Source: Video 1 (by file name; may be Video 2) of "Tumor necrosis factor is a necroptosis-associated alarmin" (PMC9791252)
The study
The authors ask how necroptosis, a lytic form of programmed cell death, relates to release of the cytokine TNF. TNF is made as a transmembrane protein and is cut (shed) by ADAM proteases, mainly ADAM17.

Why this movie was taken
It is one of three live-imaging videos of human 293T cells carrying a TNF cleavage reporter. By file name it is 293T with doxycycline-inducible MLKL1-201, which triggers necroptosis. File order may not match the caption: the ADAM10/ADAM17 double knockout with MLKL1-201, or the 293T control without it, cannot be excluded. Single panel: brightfield (grey), mCherry on the TNF reporter (red), and Alexa 488 anti-C-tag nanobody added to the medium (green), which binds only cleaved reporter. A nuclear BFP was co-transfected but is not shown. Doxycycline 1 µg/ml; imaging began 4 h later, one image per 6 min (63x). The printed clock runs from 0 to about 6 h; its zero is not defined. Scale bar length not stated.

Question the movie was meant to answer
How do cell shape, the TNF reporter and the cleavage signal behave over time in individual cells?

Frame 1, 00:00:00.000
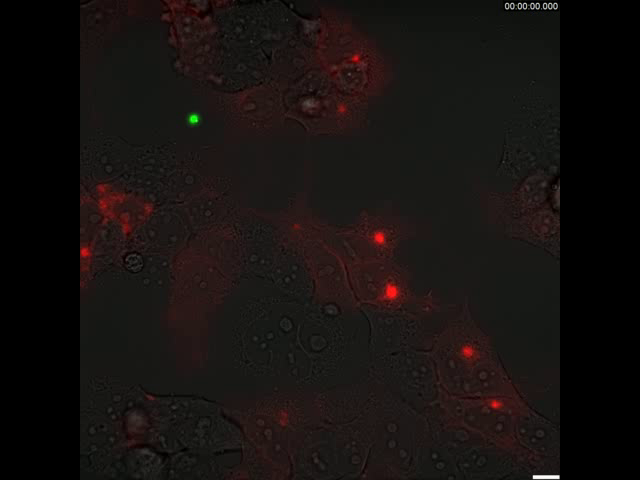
These 293T cells make TNF as a transmembrane protein that travels through the Golgi to the plasma membrane, where ADAM proteases, mainly ADAM17, can shed its ectodomain. The reporter follows both steps: mCherry sits on TNF's cytosolic tail, so it stays with the cell whether or not TNF is cut, and the anti-C-tag nanobody in the medium binds only the stump that cutting leaves on the outer membrane (PMC7939438). In necroptosis, RIPK3 normally activates MLKL, which then permeabilizes the plasma membrane. MLKL1-201, an N-terminal fragment, is expected to bypass that control when doxycycline induces it, so the experiment can ask whether membrane injury triggers shedding, and whether this precedes lysis.

At clock zero most cells look intact: they are flat, spread and joined to neighbours, with distinct nucleoli. One unlabelled cell at lower left shows a faint band where its nucleus should be, probably chromosomes aligning for mitosis. Reporter level varies from cell to cell, as expected of uneven expression. Several cells hold it in one compact spot, probably the Golgi, with fainter signal across the cell and along some borders, consistent with some reaching the surface. No attached cell shows detectable nanobody, so cleaved surface reporter is still low. The one nanobody-positive body is small, round and lies in a cell-free gap; it could be a dead-cell remnant or a nanobody aggregate. A few cells in the upper cluster look rounder and rougher, perhaps already stressed.

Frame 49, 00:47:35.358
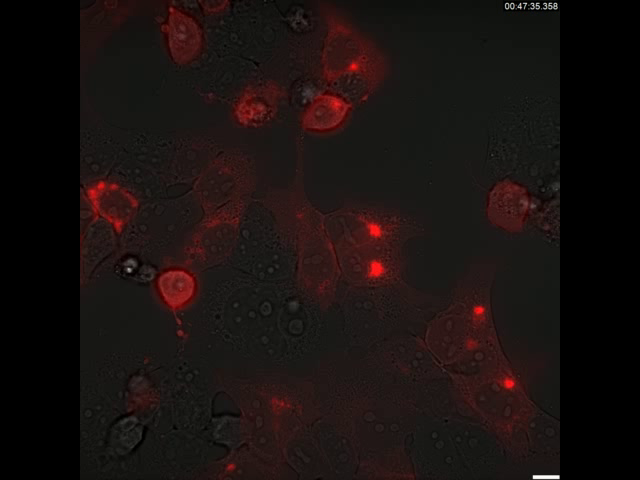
Individual cells are now dying, or starting to, one by one, which fits uneven MLKL1-201 build-up after doxycycline, while another cell completes a division. In the upper cluster, one reporter-positive cell pulls in, is round by 24 min, and by 30 min is a rough, granular body with clumped reporter. The elongated cell at left retracts over about 36 min, leaving a beaded membrane tether, but stays smooth. Its unlabelled neighbour rounds and collapses, while another upper cell contracts only in the last minutes. Nucleoli still visible in these rounded cells argue against mitosis; lysis is plausible for the collapsed ones, though apoptosis is not excluded. By contrast, the unlabelled cell at lower left holds a metaphase plate until 24 min, separates its chromosomes by 30 min and is two daughters by 36 min, so mitosis still proceeds beside dying cells.

The brighter mCherry in rounded cells probably reflects the same reporter packed into a thicker cell. No cell, even a collapsed one, shows nanobody, so rounding and collapse need not produce detectable cleavage; this would also fit ADAM-deficient cells. The earlier nanobody-positive body was gone by the next image, at 6 min, supporting loose debris or aggregate. Many flat cells keep their compact, probably Golgi, reporter, and by 42 min one flat central cell shows a few small reporter-lined rings, probably vesicles.

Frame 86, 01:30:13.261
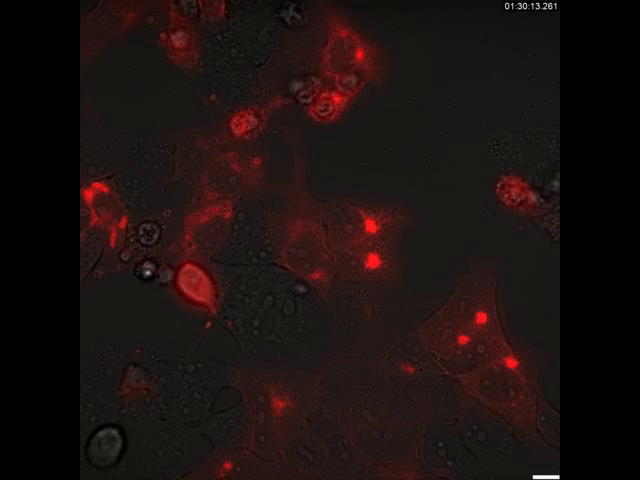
Cells keep dying out of step, and the final collapse is fast: a cell can stay smooth and contracted for tens of minutes, then become granular within one or two images. The upper-cluster cell that had just contracted collapses by 54 min; two unlabelled neighbours round by 60 min and collapse soon after. The right-hand cell and the one at upper left are smooth at 66 min but shrunken and granular by 78 min. An unlabelled flat cell at left retracts and collapses between about 78 and 90 min. Such a switch fits membrane failure once MLKL1-201 passes a threshold, although no permeability dye confirms it. Collapsed bodies retain clumped reporter, as expected if much of it is membrane-bound.

The left rounded cell stays smooth and elongates again, so contraction does not dictate immediate collapse. The two new daughters at lower left re-spread by about 60 min. In surviving flat cells, perinuclear patches and compact spots brighten, probably through continued TNF synthesis and Golgi or vesicle accumulation. In one flat central cell the perinuclear patch fills with small reporter-lined rings around dark centres, as a membrane protein would look in swelling vesicles. Nanobody remains undetectable, even on newly collapsed cells.

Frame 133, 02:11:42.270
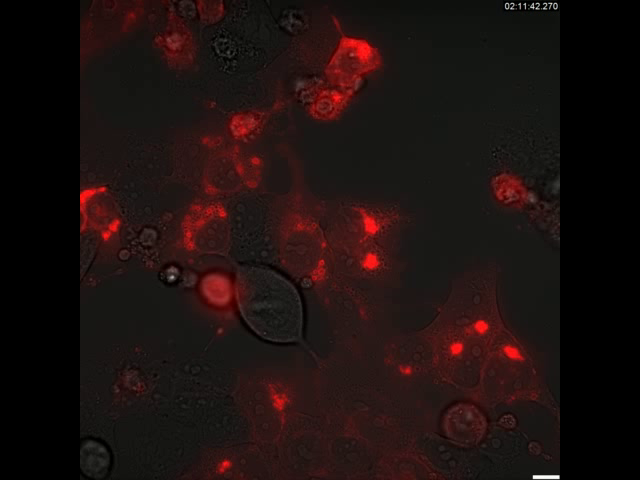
Another wave of cells is contracting and dying, while one unlabelled cell rounds up to divide rather than to die. The large unlabelled cell beside the left rounded cell loses its nucleoli, pulls in its edges between about 1:36 and 2:00, and from 1:54 carries a bright bar across its middle. That bar is most simply a metaphase plate, so its smooth lens shape and tether are mitotic rounding with a retraction fibre. By contrast, a dim cell at lower right retracts from 1:54 with its nucleolus still visible, and is round by 2:12 as its tail breaks into beads. The surviving reporter-positive cell of the upper cluster contracts from about 2:00, leaving a retraction fibre, while an unlabelled cell at upper left goes from contracting to granular between 1:48 and 2:00, so visible reporter expression isn't required for death. The left cell's elongation was transient: it is round again, still uncollapsed.

In two still-flat central cells, the reporter-lined rings enlarge and brighten, and a third cell above them gathers larger reporter-filled bodies. These are probably Golgi-derived or endolysosomal. In other cells, activated MLKL makes lysosomes cluster and fuse (PMC10782024), but stress or reporter overexpression could also swell vesicles. Compact spots persist elsewhere. Nanobody remains undetectable, so death and cleavage signal are still uncoupled here.

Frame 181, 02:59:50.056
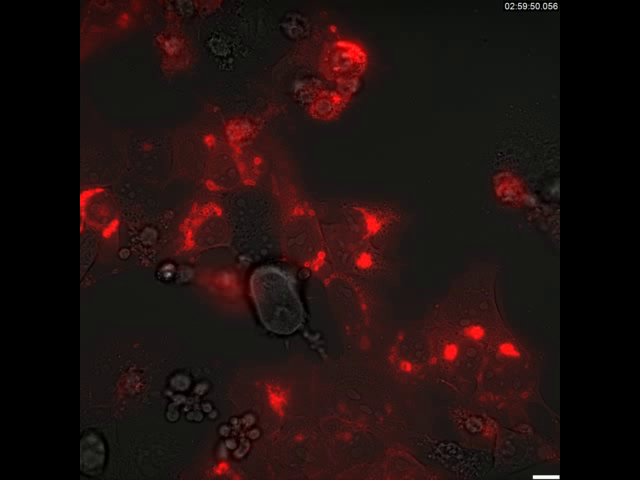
Two ways of dying now appear. Most doomed cells contract and then abruptly turn granular: the dim rounded cell at lower right collapses by 2:18, and its unlabelled neighbour contracts by 2:36 and is granular by 2:42. The reporter-positive cell of the upper cluster is fully round by about 2:42, stays smooth until 2:54, then roughens by 3:00, again suggesting sudden membrane failure. By contrast, the two sister cells born from the early division at lower left, still flat at 2:24, begin to bleb together at 2:30 and become two clusters of smooth, round bodies. Their shared timing may reflect MLKL1-201 dose or cell state inherited from one mother. The form resembles apoptotic fragmentation, although large necrotic blebs are possible.

The lens-shaped mitotic cell keeps its metaphase plate until about 2:48, nearly an hour after it formed. The plate is gone at 2:54, and at 3:00 the cell body narrows as its tether beads, consistent with anaphase. The left rounded cell loses its sharp refractile rim by 2:30; it may have collapsed or left the focal plane.

In the flat central cells, reporter-lined vesicles become fewer, larger or clumped, probably through fusion and clustering. Nanobody is still undetectable, including on the newly granular upper cell, so its collapse produced no immediate cleavage signal.

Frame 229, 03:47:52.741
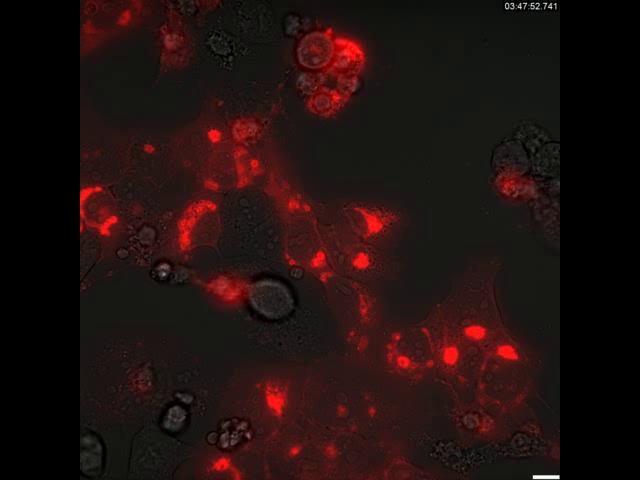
Death continues cell by cell, while the mitotic cell completes division, so neither rounding nor blebbing alone commits a cell to lysis. The lens-shaped cell blebs strongly and cleaves in two at 3:06; by 3:12 its daughters are separate. One re-spreads by about 3:24, and the other stays a smooth sphere. In other dividing cells, cortical blebbing commonly accompanies cytokinesis. At lower left, one of the blebbing sisters draws its bodies back into a single ruffled body by 3:12, blebs again, then rounds up. This weakens the apoptotic-fragmentation reading and favours dynamic blebs on a still-connected cell; the other sister shrinks into a compact cluster.

Other cells still fail quickly: one at lower right rounds by 3:18 and is granular by 3:24. Unlabelled cells at the right edge balloon into smooth lobes by 3:30, and part of that group is rough by 3:36. The left rounded cell comes back into view from 3:06 as an irregular body with clumped reporter, so it has probably collapsed. In the upper cluster, a dim reporter-positive cell contracts and is smooth and round by 3:48, with its mCherry mainly in an internal patch. Yet no cell binds nanobody; one unattached positive speck appears only at 3:36, like the earlier debris.

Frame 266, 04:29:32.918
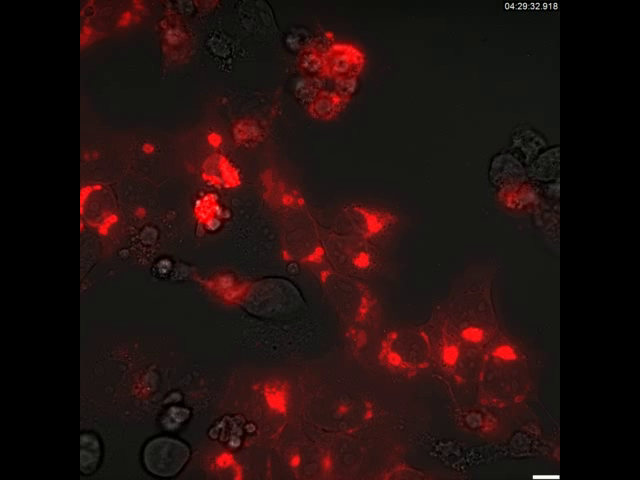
Two flat central cells now join the dying, so a long-lasting spread shape did not mean protection. The lower one, packed with reporter-lined vesicles, is flat at 3:54, shrunken with crowded reporter by 4:00, and blebbing by 4:06. Its blebs persist to 4:29, perhaps from actomyosin pressure on weakened cortex; apoptosis remains possible. Its upper neighbour, which held fewer, larger reporter-filled bodies, pulls in abruptly between 4:18 and 4:24, these packing into a dense mass. The brightening probably reflects compaction, too fast for new TNF synthesis. A third central cell with clear reporter-lined rings stays flat, so vesicle swelling does not by itself bring immediate contraction.

The smooth upper-cluster cell turns granular by 4:00, in keeping with sudden membrane failure. A flat unlabelled cell at lower left rounds by about 4:06 and stays smooth, with a faint band across its centre that suggests a metaphase plate, so this is probably mitotic entry. The still-rounded daughter of the earlier division flattens slowly from 4:00 onward, as expected of a daughter re-attaching.

No cell shows detectable nanobody, so neither contraction, blebbing nor collapse yields a visible cleavage signal.

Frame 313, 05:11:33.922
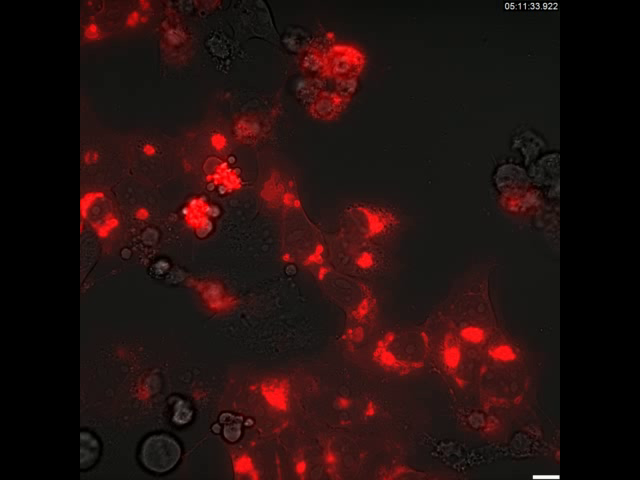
Fewer cells fail in this interval, and death now looks slower. The upper of the two central cells, which contracted last, keeps its vesicles packed in a dense mass and begins to bleb at about 4:42, with several rounded blebs persisting to 5:12. Its lower neighbour still blebs, and the lower-left blebbing sister replaces many small lobes with fewer, larger ones. Such blebs may grow or merge where membrane has detached from the cortex. Neither central cell has turned granular, so blebbing can last at least an hour without the abrupt collapse seen earlier.

The slower daughter of the central division flattens progressively and is almost fully spread by 5:06, about two hours after cytokinesis and well behind its sister. This gradual change favours re-adhesion over lysis. The lower-left round cell stays smooth for over an hour, and its central band is now sharp, as a metaphase plate would be; with no anaphase yet, its mitosis looks delayed.

Many reporter-positive cells remain spread, perhaps through low MLKL1-201 or membrane repair. Nanobody binding remains undetectable on all cells, including those blebbing.

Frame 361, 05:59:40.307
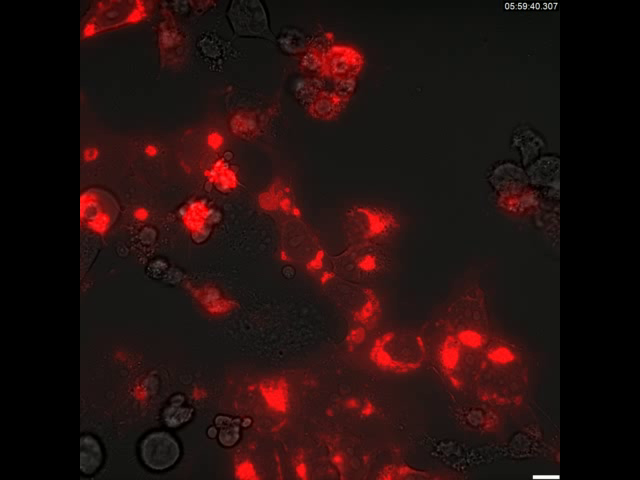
Cells still enter the contraction programme almost six hours in. The reporter-positive cell at the left edge retracts by 5:24 and is a rounded dome with a trailing fibre by 5:30, its nucleolus still visible, so it is not in metaphase. Between 5:42 and the end, a clear, organelle-free zone opens beneath its membrane while nucleus and reporter-filled organelles draw into a denser core; this may be swelling as the membrane starts to leak, though no dye tests that. At upper left, a flat reporter-positive cell draws in more gradually from about 5:36 into an angular, brighter body, while the unlabelled cell near the upper cluster narrows onto its tethers. This late recruitment fits slow, uneven MLKL1-201 build-up.

Beside the upper central cell's dense vesicle mass, a large pale lobe, either a bleb or the displaced nucleus, fades over the last two images, perhaps by rupture. The lower-left round cell keeps its chromosome band for nearly two hours without anaphase, so it is probably delayed or arrested in metaphase; MLKL stress and light damage are both possible causes.

Nanobody never marks an attached cell. In the two companion movies of this study it does mark attached cells, dying ones included, so the assay works. With such widespread death, this field best fits ADAM10/ADAM17-deficient cells expressing MLKL1-201.

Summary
In this reporter system, TNF travels through the Golgi to the cell surface, where ADAM cleavage exposes a tag on the remaining stump for the nanobody; mCherry, on the cytosolic tail, stays with the cell (PMC7939438). Doxycycline-induced MLKL1-201 is expected to permeabilize membranes without upstream RIPK3 control.

At 0:00 most cells were flat, with reporter often in compact, probably Golgi, spots. From about 0:24 cells died asynchronously, probably because MLKL1-201 accumulates unevenly. Many contracted and then turned granular within one or two images (0:30, 0:54, 1:18, 2:18 and 3:00), consistent with membrane failure, though no permeability dye confirms lysis. Cells without visible reporter died too.

Division continued alongside death. One lower-left cell divided at 0:30–0:36, and both sisters blebbed together from 2:30. A central cell rounded into metaphase by 1:54 and cleaved at 3:06; one daughter re-spread by 3:24, the other by about 5:06. A third cell held a probable metaphase plate from 4:06 to the end.

Reporter-lined vesicles appeared from about 0:42 and enlarged. Two central cells contracted at 4:00 and 4:24 and then blebbed persistently. mCherry rose severalfold in some spread cells. A left-edge cell was still rounding at 5:24–5:30. Nanobody never detectably marked an attached cell.

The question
The movie follows shape and reporter well: doomed cells contract, then collapse or bleb, while mCherry compacts and stays with the bodies (0:30, 1:30, 3:00, 4:30). Rounding alone is not a death sign, because mitotic cells round too. Cleavage signal stays undetectable on every attached cell through 5:59; the positive body at 0:00 and the speck at 3:36 were unattached and each present in one image only.

The companion movies show that the nanobody works. In one, with many deaths (Video_3), attached cells are already positive at 0:00, and positive, still-spread cells later round and collapse, for example between about 1:48 and 2:36. In the other, with few deaths (Video_2), weak signal appears on spread cells from about 3:00–3:30, and a cell that shrinks by 4:18 was positive while spread at 3:42. Abundant death without nanobody therefore best identifies this file as the ADAM10/ADAM17 double knockout with MLKL1-201, against its file name; the assignment is inferred from behaviour. Here death proceeds without detectable shedding, so shedding is not required for it. The order of shedding and lysis can be read only in the companions, where signal can precede collapse.

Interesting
1. Reporter-lined vesicles swell and cluster in central cells from about 0:42. One such cell contracts at 4:00, but another stays flat to the end, so swelling does not simply predict death. MLKL1-201 might act on endolysosomes, as activated MLKL does on lysosomes elsewhere (PMC10782024), or overexpressed TNF might overload trafficking. The swelling is clear, its cause uncertain. Golgi, Rab7 and LAMP1 markers, with and without doxycycline, would test this.

2. Dying cells follow different courses: some collapse within 6–12 min, whereas the central cells bleb for well over an hour without turning granular. MLKL dose, membrane repair or apoptosis could decide the course. I am fairly confident of the difference, not the cause. Tagged MLKL1-201, a permeability dye and a caspase-3 reporter, with caspase or ROCK inhibitors, would separate these.

3. Mitosis may slow during the movie: a plate resolved by 0:30, one lasted nearly an hour, and one had not resolved after nearly two. With three cells this is only a hint; MLKL stress, phototoxicity or chance could explain it. The sisters that blebbed together suggest inherited MLKL dose or state. A histone label, tagged MLKL1-201 and lineage tracking with and without doxycycline would test both ideas.

